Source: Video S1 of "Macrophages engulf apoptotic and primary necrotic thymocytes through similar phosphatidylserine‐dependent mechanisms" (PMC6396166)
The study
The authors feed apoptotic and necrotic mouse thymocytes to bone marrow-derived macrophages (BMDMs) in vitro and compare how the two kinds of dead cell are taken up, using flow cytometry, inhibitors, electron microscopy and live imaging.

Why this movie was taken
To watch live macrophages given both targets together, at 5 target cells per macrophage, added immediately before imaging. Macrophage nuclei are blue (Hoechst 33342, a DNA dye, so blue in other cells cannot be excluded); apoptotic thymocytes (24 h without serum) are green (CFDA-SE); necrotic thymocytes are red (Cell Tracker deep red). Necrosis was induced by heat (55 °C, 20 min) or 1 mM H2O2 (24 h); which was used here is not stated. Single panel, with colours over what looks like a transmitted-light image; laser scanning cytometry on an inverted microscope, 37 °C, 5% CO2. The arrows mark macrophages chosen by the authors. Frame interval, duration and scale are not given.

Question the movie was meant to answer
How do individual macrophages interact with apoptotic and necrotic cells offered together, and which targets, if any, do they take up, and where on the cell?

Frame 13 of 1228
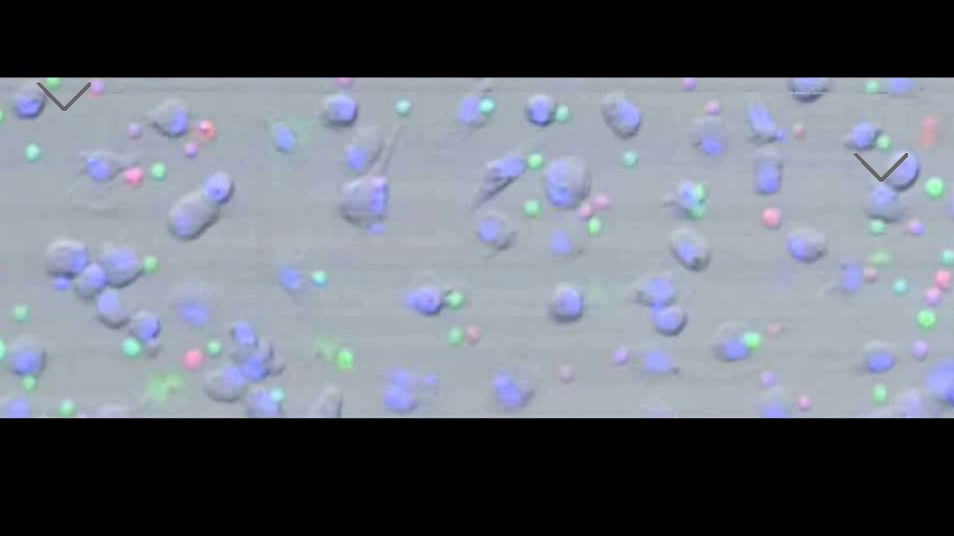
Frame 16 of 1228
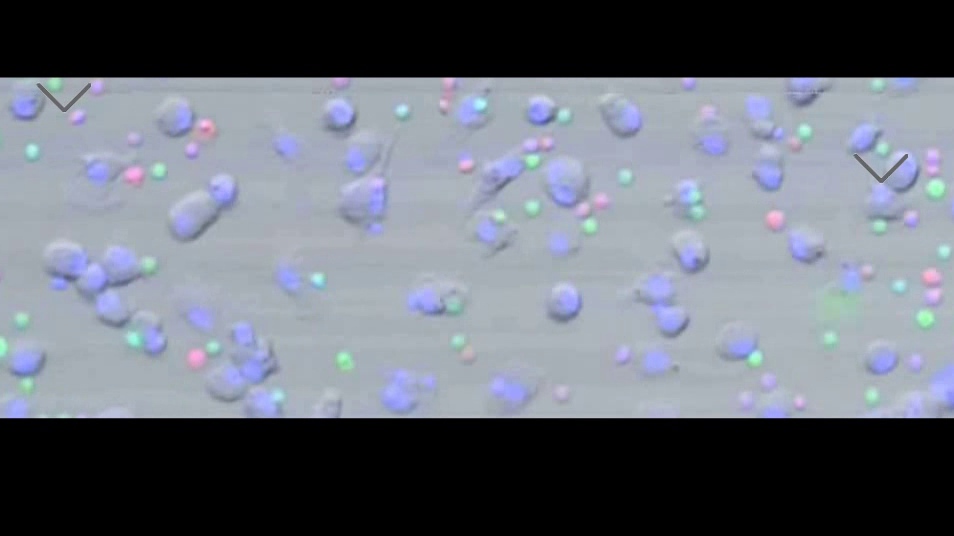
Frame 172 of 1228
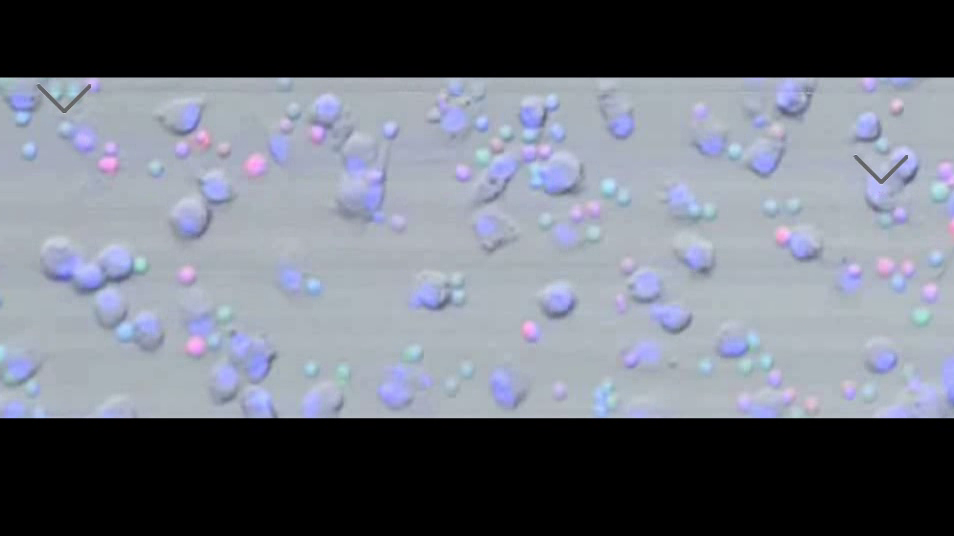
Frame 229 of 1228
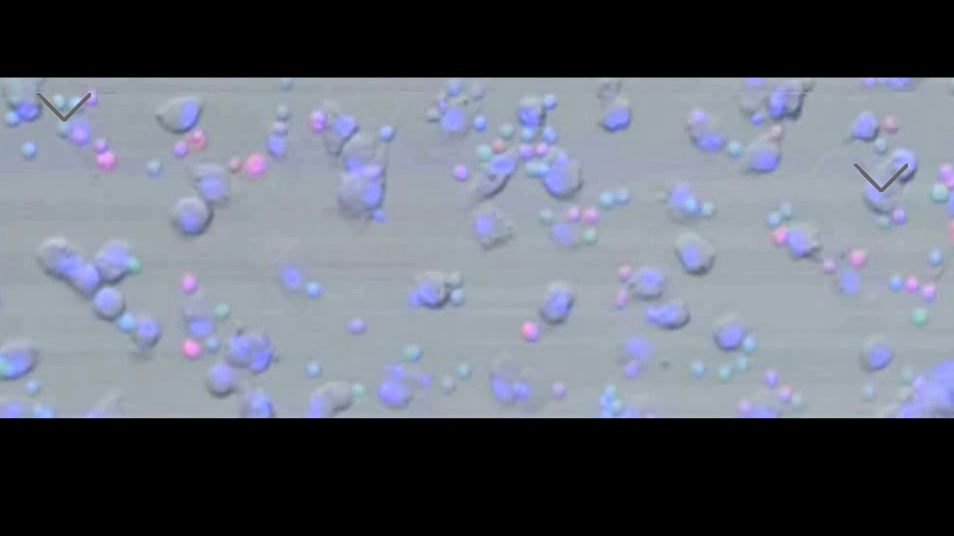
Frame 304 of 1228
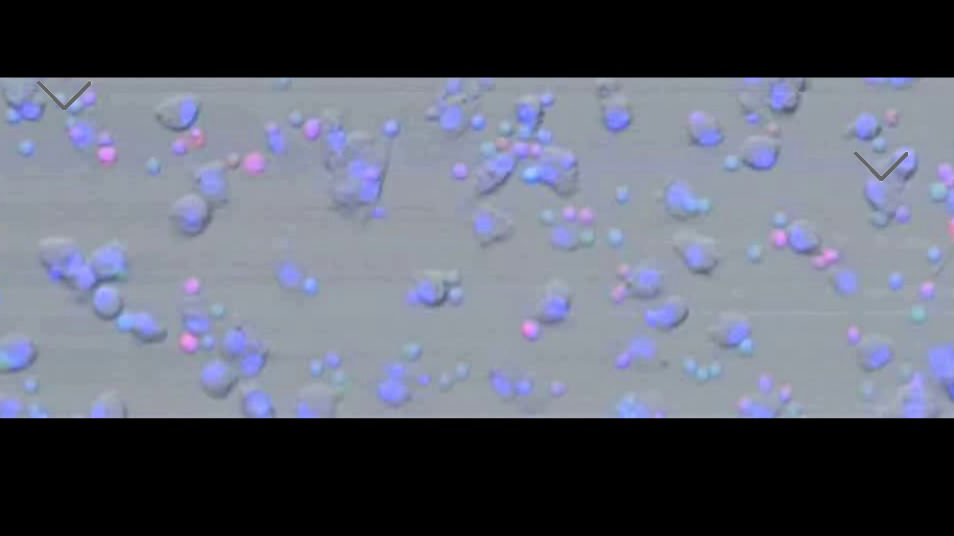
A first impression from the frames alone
One side of a macrophage takes two apoptotic targets in succession. Seen: a tip spreads over one apoptotic cell, whose signal is lost inside the outline. The macrophage rounds up, then the same side reaches a second apoptotic cell, which moves into the outline at about 307-355. Inference: uptake polarity persists, for example through locally retained receptors or primed actin, instead of being chosen anew for each target. The alternative is simple geometry: neighbours occupy the other sides and leave only one face free.

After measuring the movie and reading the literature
One macrophage swallows two dying cells same-side
In a crowd of touching macrophages, one cell appears to take in two green-labelled dying cells one after the other through the same free side, but this is a single case with almost no targets on offer elsewhere, so the movie cannot show that the cell prefers or remembers that side.

The test this idea needs, entry angles over many macrophages that eat twice, could not be done. There is one such cell here, and 8 other fields gave no further clear pair. What follows is about one macrophage.

The event is visible. In the left-hand cluster, the right macrophage reaches over a green apoptotic thymocyte at frames 37-76, rounds up by about frame 100, then extends again on the same side and takes a second. The first lies at about 0 deg and moves from 38 to 26 px before disappearing after frame 61. The second returns to the right edge at -3 deg by frame 148, waits, and moves from 22 px at frame 223 to 3 px at frame 334. They are two cells, since both are visible at frame 61. The second entry began well before the first reader's 307-355. Image updates come only every 12-15 frames, and drift is about 5 px.

'Signal is lost' needs caution. Free green cells also fade, by about 30-50% in the first 85 frames and from a median of 49 to 20 between frames 97 and 361. Inward movement is the evidence for uptake, and with no z information it is firmer for the second target.

Whether polarity persists is untested. Neighbours cover the left and lower sides. Up to frame 385 the only clear targets within 50 px were the two that were eaten. Random entry on the roughly 227 deg of free edge would agree within 10 deg about 9% of the time, in a cell picked afterwards. Against my reading, the second target first stood near the upper right (35 deg) and was not taken there, though the cell was still busy with the first. Against a lasting portal, a later target lingered near the same side through frames 802-901 and left, apparently without touching. No membrane, receptor or actin label exists, and the cell rounds up in between, so nobody can say whether the same membrane patch was reused.

Same-site uptake is also the source paper's own message: portals used for several apoptotic cells, two arrowed macrophages in this movie, Video S2, Fig. 5D and Fig. S1. PMC5380344 states that apoptotic cells were often engulfed at the same lamellipodial site with active Rac1. PMC13117700 tests the polarity idea directly with coated needles and beads.

Verdict: a correctly seen, unmarked single example of a known behaviour, mechanism open, with geometry and supply the more likely cause.

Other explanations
1. Persistent phagocytic portal or primed edge (about 25%). For: same side extends twice; target 2 passed the upper right and entered on the right; the authors present the arrowed macrophages and Video S2 as same-site uptake. Against: the tip retracts and the cell rounds between events, so the patch cannot be followed; a later target stayed about 30-35 px away on this same side through frames 802-901 and left uneaten, though it seems not to touch. Untested: any marker of a portal.
2. Overlap in z or fading mistaken for uptake, for at least target 1 (about 15%, overlaps the others). For: no z, field-wide fading. Against: target 1 moves inward under the spreading tip; target 2 travels about 30 px to near the macrophage centre.
3. Target 1 released and taken again: rejected, both visible at frame 61.
4. Drift or splicing: rejected for this event; the path is smooth over more than 15 exposures.

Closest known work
Nearest: PMC5380344 (opened at passages), which states that apoptotic cells were often engulfed at the same lamellipodial site, where active Rac1 is recruited, citing Nakaya 2008 (PMC2442128, could not be opened). Same phenomenon, with a molecular marker. What is left as new here is only one more example, in a clustered BMDM.
PMC6396166 (source, opened): same cells, same-site successive uptake; marks apoptotic + necrotic pairs and quotes portals for several apoptotic cells.
PMC13117700 (opened at passages): with IgG-coated needles and beads, sites near an active extension respond promptly, opposite sites late, and adjacent beads are eaten in order. A controlled test of the polarity idea, with artificial targets.
PMC6920856 (opened only for its reference to Toth 2009 on the transglutaminase 2 phagocyte portal, not read).

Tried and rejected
Target 2 as released target 1 (rejected). Drift or splicing. Green loss as proof of uptake (weakened by free cells). Search for targets on other faces (none clear within 50 px up to frame 385 apart from target 2's own pass at 35 deg). A green cell at 146 deg, 32 px, seen at frames 394-400 in the notch between macrophages had moved off by frame 406, uneaten. Search for more pairs: 0 clear in 8 other fields; in three of them green cells stayed attached to one side for a long time without clear uptake. Automatic tracking was too weak for a full count: 11 of 56 green cells survive from frame 97 to 361.

